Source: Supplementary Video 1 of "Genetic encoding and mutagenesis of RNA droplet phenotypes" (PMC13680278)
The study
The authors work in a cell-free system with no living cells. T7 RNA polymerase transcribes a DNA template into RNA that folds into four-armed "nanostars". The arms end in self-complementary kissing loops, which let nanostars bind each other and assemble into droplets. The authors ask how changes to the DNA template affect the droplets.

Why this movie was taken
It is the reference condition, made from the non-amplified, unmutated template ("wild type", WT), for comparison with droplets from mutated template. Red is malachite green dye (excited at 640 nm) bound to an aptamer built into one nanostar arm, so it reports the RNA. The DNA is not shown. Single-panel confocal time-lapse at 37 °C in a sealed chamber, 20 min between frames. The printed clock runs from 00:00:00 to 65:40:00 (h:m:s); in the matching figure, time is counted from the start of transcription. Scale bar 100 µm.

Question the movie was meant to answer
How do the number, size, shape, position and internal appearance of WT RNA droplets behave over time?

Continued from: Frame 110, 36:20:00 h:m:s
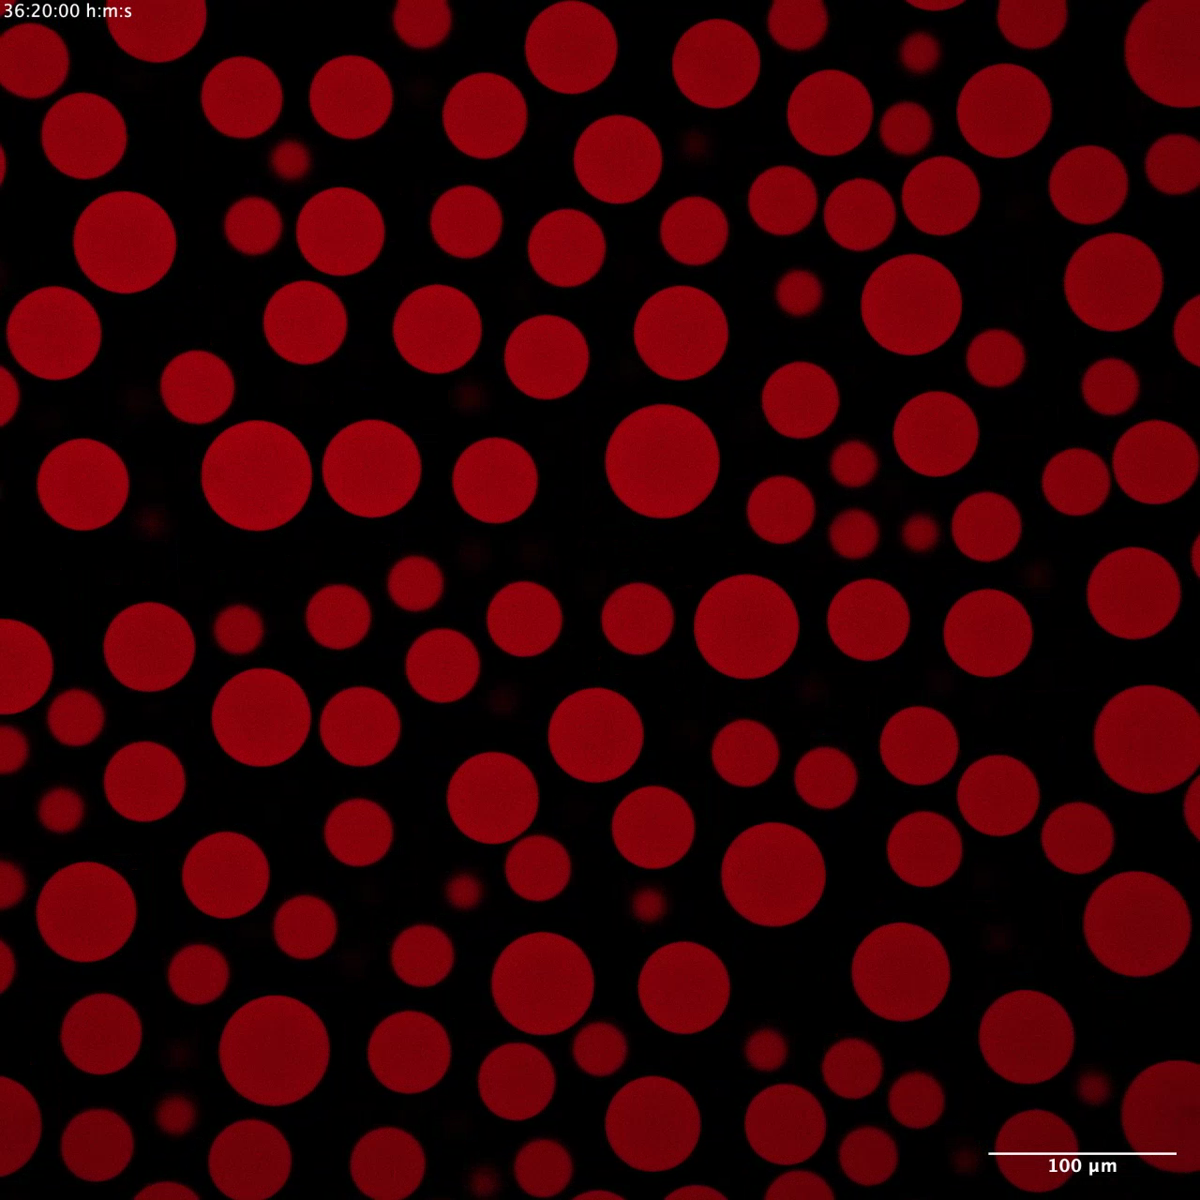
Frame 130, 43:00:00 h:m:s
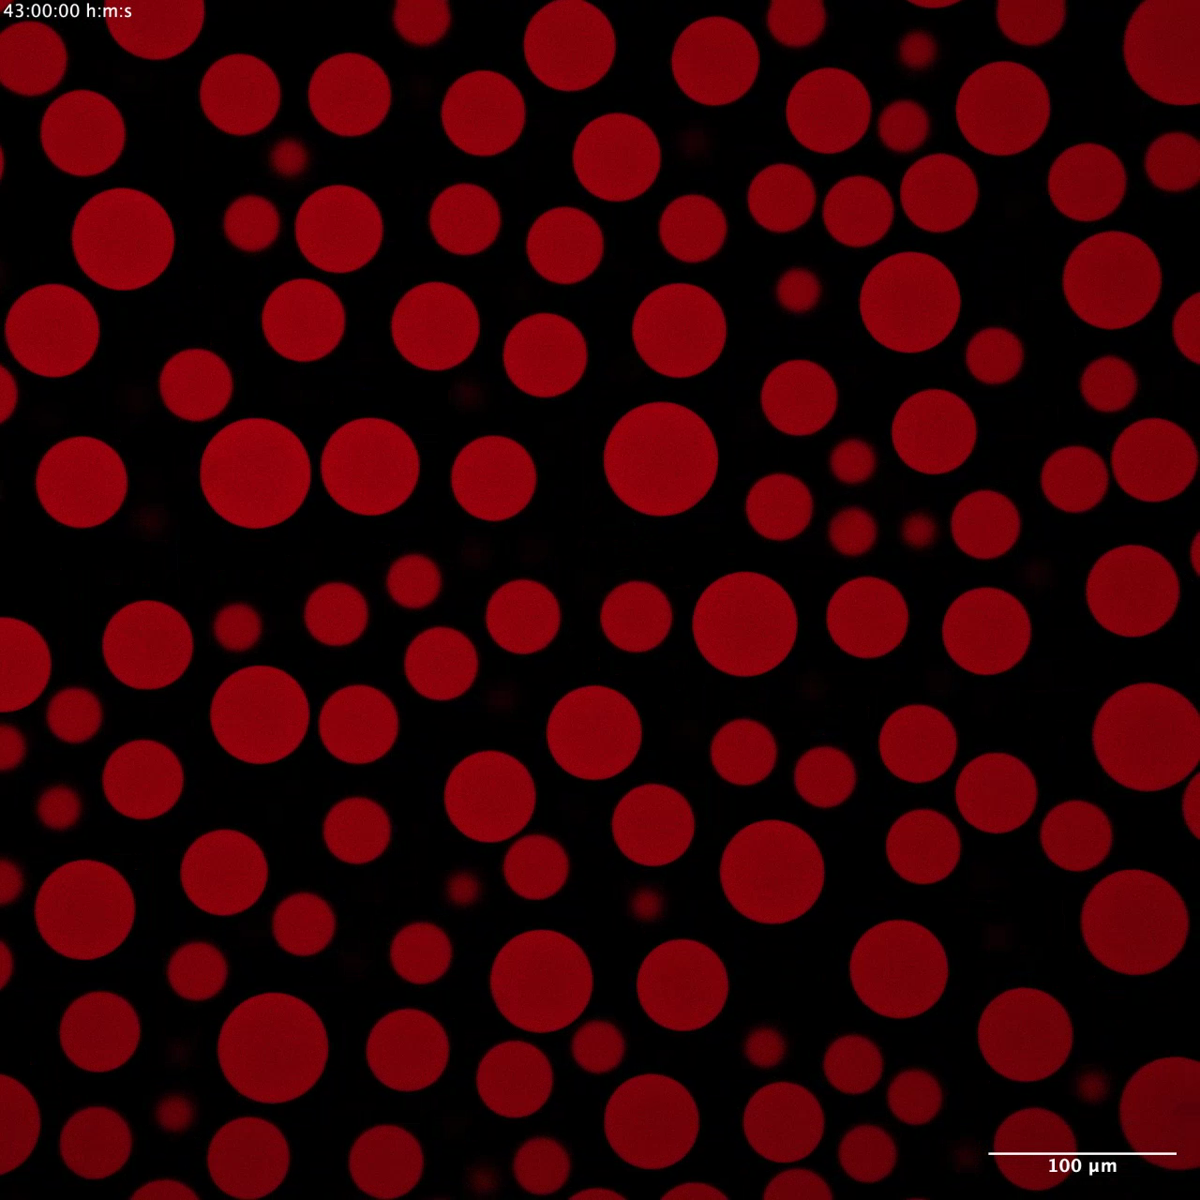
The RNA droplets remain at a standstill: in nearly seven hours no pair merged, no new droplet appeared, and the larger droplets kept their size and round outline. The whole field shifted by about 1-1.5 µm, again stage drift, while neighbours held their spacing to within a micrometre or two. The close pairs below centre and at the right edge remain apart, supporting pinning to the floor. Without a fusion, whether the kissing-loop network still flows stays untested.

Small, low-lying droplets look slightly dimmer, and sections under 35 µm are about 1 µm narrower. A further focal rise could cause this, but so could Ostwald ripening, in which nanostars slowly pass from small droplets to large ones, or plain RNA loss. The largest droplets have not grown, which gives no support to ripening. The faintest beads have faded to near background, so the loss of one could be missed.

Malachite green signal is essentially steady, without cavities, so most aptamers probably stay folded and dye-bound at 43 hours. Any new synthesis and breakdown are either minor or balanced; transcription has probably largely stopped.

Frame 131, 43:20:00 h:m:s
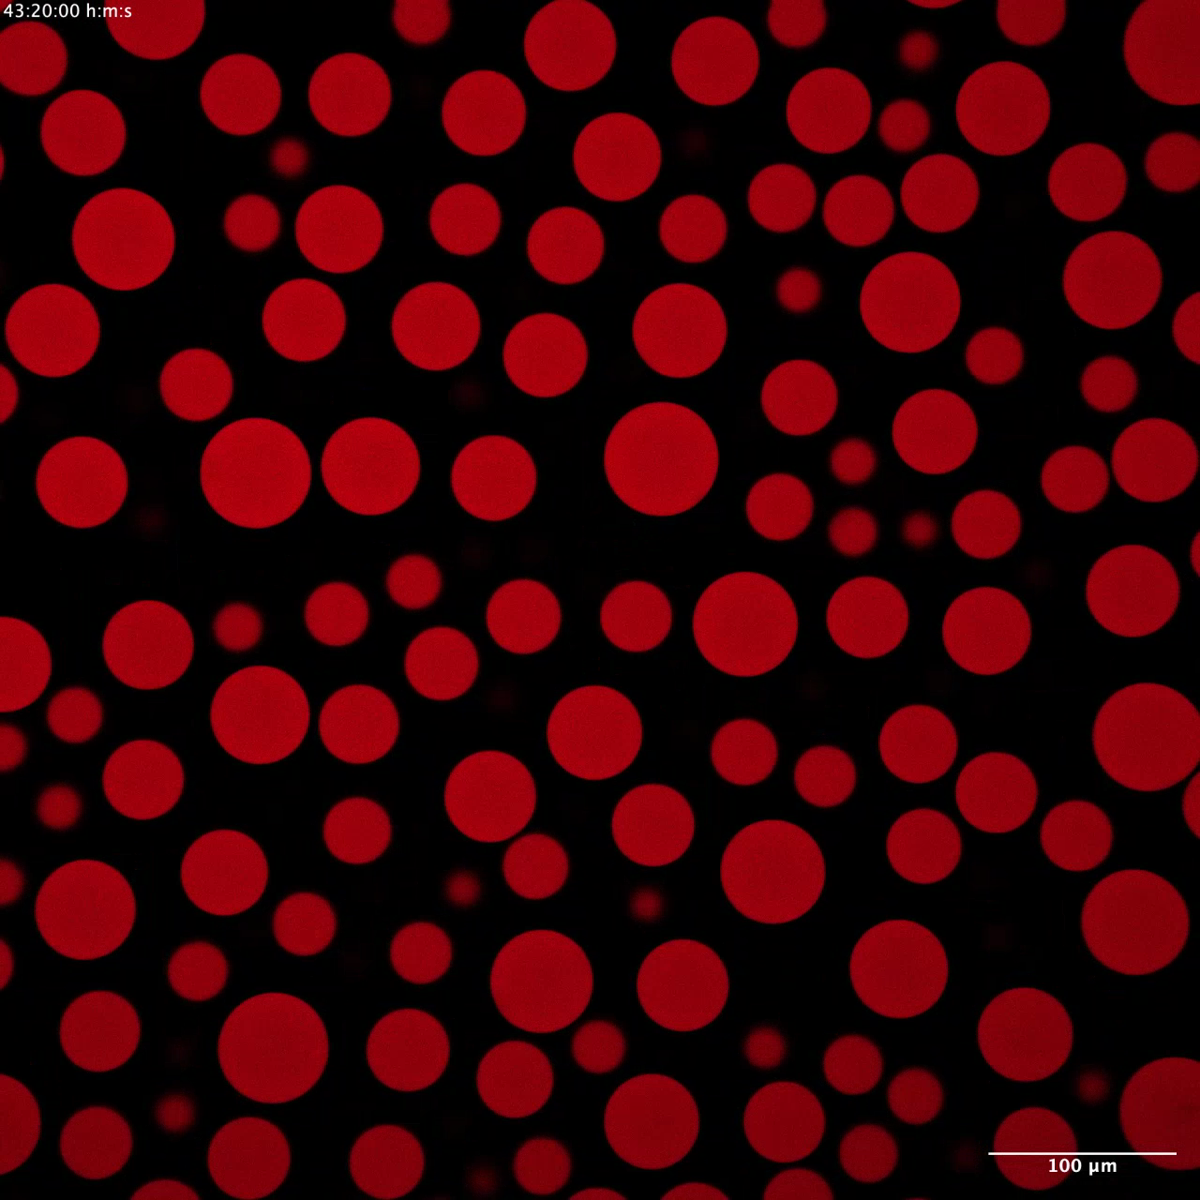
The RNA droplets did not visibly change in these 20 minutes: none fused, appeared, grew or shrank, and even the closest pairs kept their gaps, as expected if they are pinned to the floor.

Malachite green signal, however, rose by about 16% in a single step, in large and small droplets alike and by the same fraction everywhere in the field. New RNA is an unlikely cause, because extra nanostars should enlarge droplets or seed new ones, and more aptamer folding or dye binding would be surprising as a sudden step after hours of steady signal. A change in excitation power or detector gain fits better, and the mutant movie steps up by nearly the same fraction at the same clock time. It mirrors the abrupt drop at 19:40, so brightness here cannot be taken as RNA amount.

Interiors remain free of cavities, and without a fusion the fluidity of the kissing-loop network is still untested.

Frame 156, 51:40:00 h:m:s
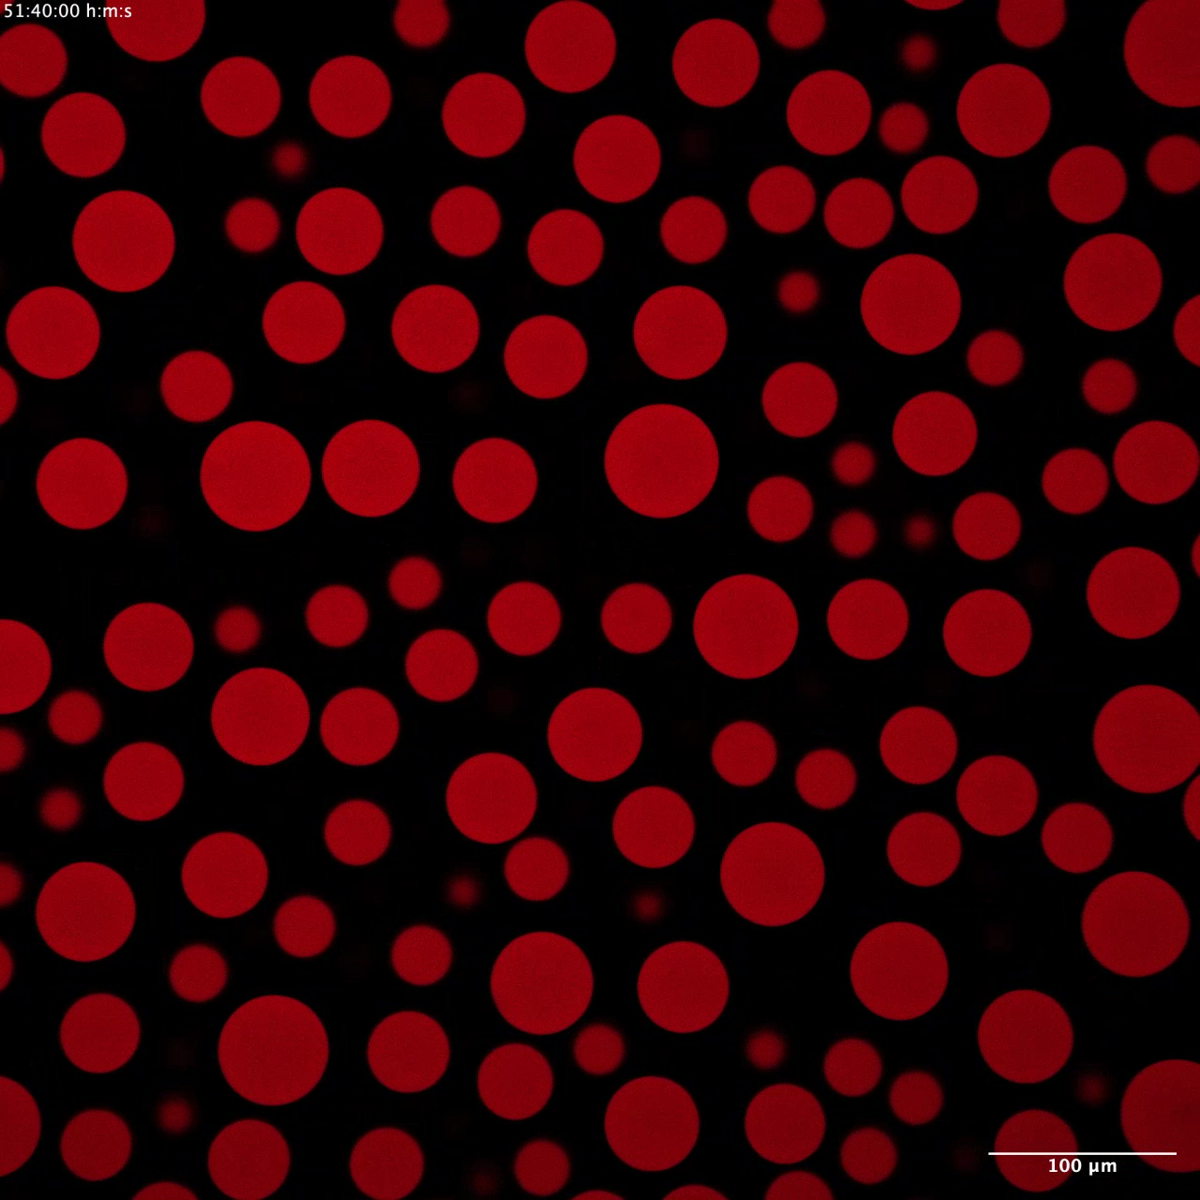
The RNA droplets stayed at a standstill for another eight hours: none fused or appeared, and all sharply focused ones remain round. Their spacing is kept while the whole field drifts by about 1 µm, so even the closest pairs stay apart, as expected if the floor pins them.

The largest central droplet still measures about 61 µm across, leaving little room for net RNA gain or loss there. Some strand cleavage could still go unseen, because kissing loops may keep damaged nanostars in the dense phase. Smaller droplets persist beside large neighbours but their sections narrowed, by about 1 µm at 25–35 µm and 0.5 µm at 35–45 µm. Slow RNA loss or Ostwald ripening would do this, and a small focal rise would look the same.

Malachite green signal eased down by about 6% across droplets of all positions. Without shrinkage of the largest droplets, slight bleaching or illumination drift is likelier than RNA loss, though some aptamer unfolding or dye release is possible. No cavities have formed, and fluidity remains untested without a fusion.

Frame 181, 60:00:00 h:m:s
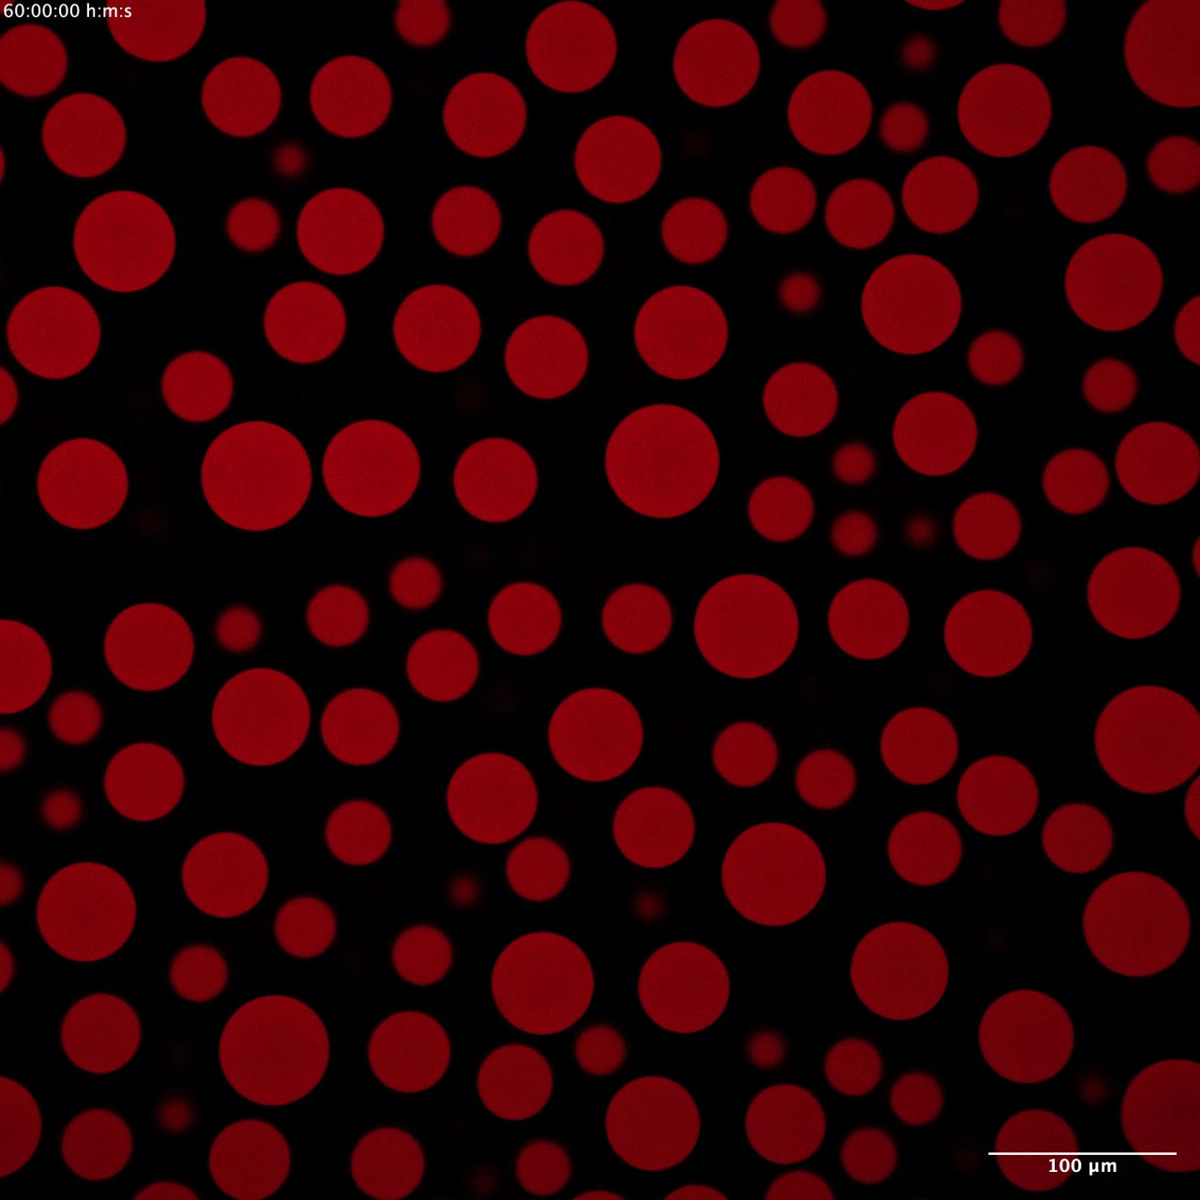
The RNA droplets remain at a standstill: in more than eight hours none fused, appeared, vanished or lost its round outline, and neighbours kept their spacing while the whole field drifted by less than a micrometre. The largest central droplet is still about 61 µm across, and small droplets persist beside large ones, so neither net RNA loss nor Ostwald ripening is noticeable.

Malachite green signal continued the slow decline seen before 51:40, falling by perhaps a tenth or more in large and small droplets alike. Unlike the steps at 19:40 and 43:20, this fade is gradual, so bleaching, dye breakdown or lamp drift fits. Slow RNA cleavage in warm, magnesium-containing buffer could also disable some aptamers while kissing loops hold the damaged nanostars in the droplet; brightness cannot separate these.

Interiors stay free of cavities. Round shape shows that surface tension acted earlier, not that the network still flows now, so late fluidity remains untested.

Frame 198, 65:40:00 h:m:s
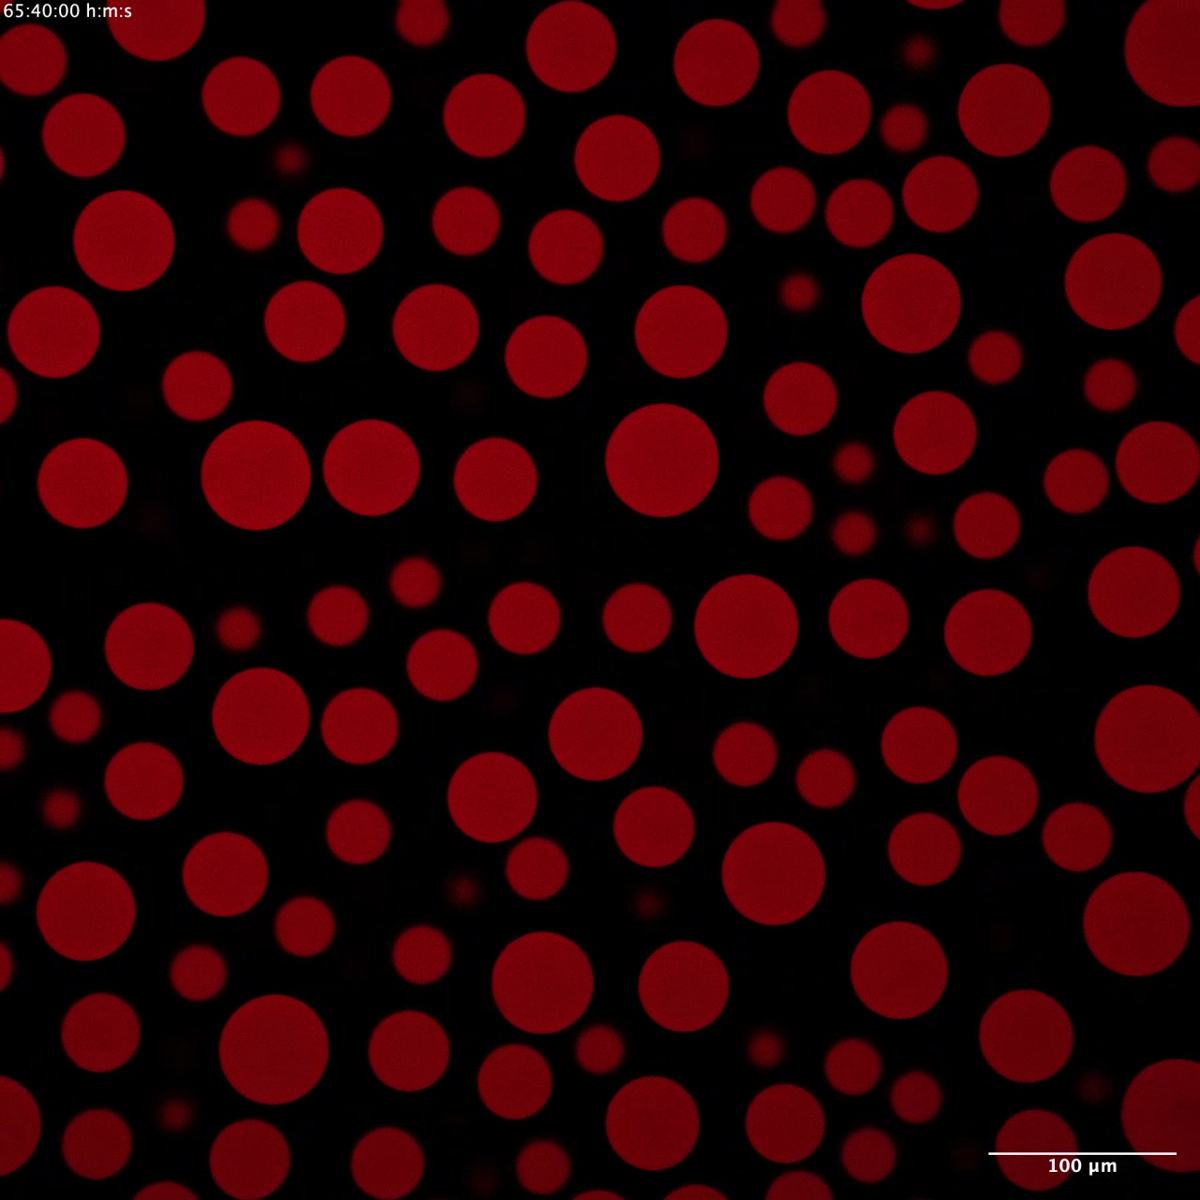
The RNA droplets ended the recording at a standstill: in the last 5 h 40 min none fused, appeared or deformed, and neighbours kept their gaps while the whole field drifted by less than a micrometre. The largest central droplet is still about 60 µm across and small ones persist beside it, so any net RNA loss or Ostwald ripening is slow; sections of 25–35 µm narrowed by only about 0.7 µm, which a focal rise could also cause. Malachite green signal eased slightly further, which bleaching, dye breakdown or some aptamer damage could each explain.

Taken together, WT nanostars condensed into many small droplets within the first hour, grew by uptake for several hours, and coarsened mainly by fusion, fast at first and rare after about 10. The likely limit was lack of contact between droplets that had stopped growing and were held on the floor, since fusions still relaxed at 20–21 hours. The reference end state is stable, round, well-separated droplets, about 60% of them 35–55 µm across and a third smaller in section, without visible cavities. Whether the kissing-loop network still flows at 65 hours remains untested.

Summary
T7 RNA polymerase makes RNA that folds into four-armed nanostars, and reversible kissing loops between the arms condense them into liquid droplets. The zero-time image is a repeat of the 01:00 image, so the record starts at 00:20. From 00:20 to 00:40, faint specks multiplied and brightened, consistent with nucleation fed by transcription. By 01:00–01:40, droplets had joined into lobed bodies that surface tension was rounding, while RNA came to cover much more of the plane. Droplets that did not fuse also widened, by about 1.5 µm per 20 min at 01:20–01:40, more slowly later, and hardly at all after 08:00, and their malachite green signal rose until about 13:00. Fusion meanwhile cut droplet number. Necks disappeared within about 40 minutes and full rounding took 80–140, as expected of a viscous network whose bonds keep exchanging. Some fusions cascaded into neighbours, and small out-of-focus droplets bridged others. After about 10:00 mergers became rare, and the last one seen began by 19:40 and was round by 21:00. For the remaining 45 hours droplets held their places, probably through weak attachment to the floor. Signal stepped down by 32% at 19:40 and up by 16% at 43:20, uniformly and also in the mutant movie, so these are imaging changes; later it faded slowly.

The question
The movie answers most of it. WT droplets go from hundreds of small beads to roughly 120 well-separated bodies in the field. Most are about 35–55 µm across, a third are smaller in section, and the largest is about 60 µm (00:20–00:40, 01:40, 08:00, 65:40). Shape goes from specks through lobed, fusing bodies to round profiles. Position is mobile enough for fusion early and nearly fixed after about 21:00 (compare 36:20 with 65:40). Interiors stay largely uniform, with centres of large droplets only about 6% dimmer, and without visible cavities. In the mutant movie, by contrast, droplets fill with vacuoles and their number keeps falling after 20 hours. The answer is only partial for the first 20 minutes, because the true zero-time image is missing, and for late fluidity, because no fusion tests it. One focal plane cannot give total RNA volume.

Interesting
1. Fusion speed reports material properties. Elongation of bodies of about 50 µm decays with a time constant near 30 min, implying viscosity divided by surface tension of very roughly 1 min/µm. This resembles the 2–2.5 min/µm reported for other RNA nanostar droplets at 30 °C (PMC11567899). Fusions at 14:40 relaxed about as fast as early ones of similar size, so I am fairly confident of no hardening by 17 hours. Faster imaging would refine the value, and pushing droplets together at 60 hours would test late ageing. FRAP would need dye covalently linked to the RNA, because aptamer-bound dye recovers quickly, probably by exchange with the solution (PMC11567899).

2. Near neighbours can stay unmerged for tens of hours, and one fusion pulled its body away from a third droplet. Mergers faded as untouched droplets stopped growing, so two causes may act together: growth no longer pushes neighbours into contact, as proposed for similar droplets (PMC11567899), and floor adhesion keeps them from wandering. Confidence is moderate. Passivated chambers, or late addition of nucleotides and polymerase, would separate these.

3. After about 20 hours sections of small droplets dim and narrow steadily, by about 5 µm at 25–35 µm, while those above 55 µm keep their size. A slow focal rise of about 3 µm fits spheres on a floor well, but RNA loss from small droplets fits almost as well. Ostwald ripening gets no support from large droplets, which do not grow. Confidence in any real shrinkage is low. Z-stacks with focus locking would give volumes, and a covalent RNA label plus gel analysis would separate RNA loss from dye or aptamer failure.

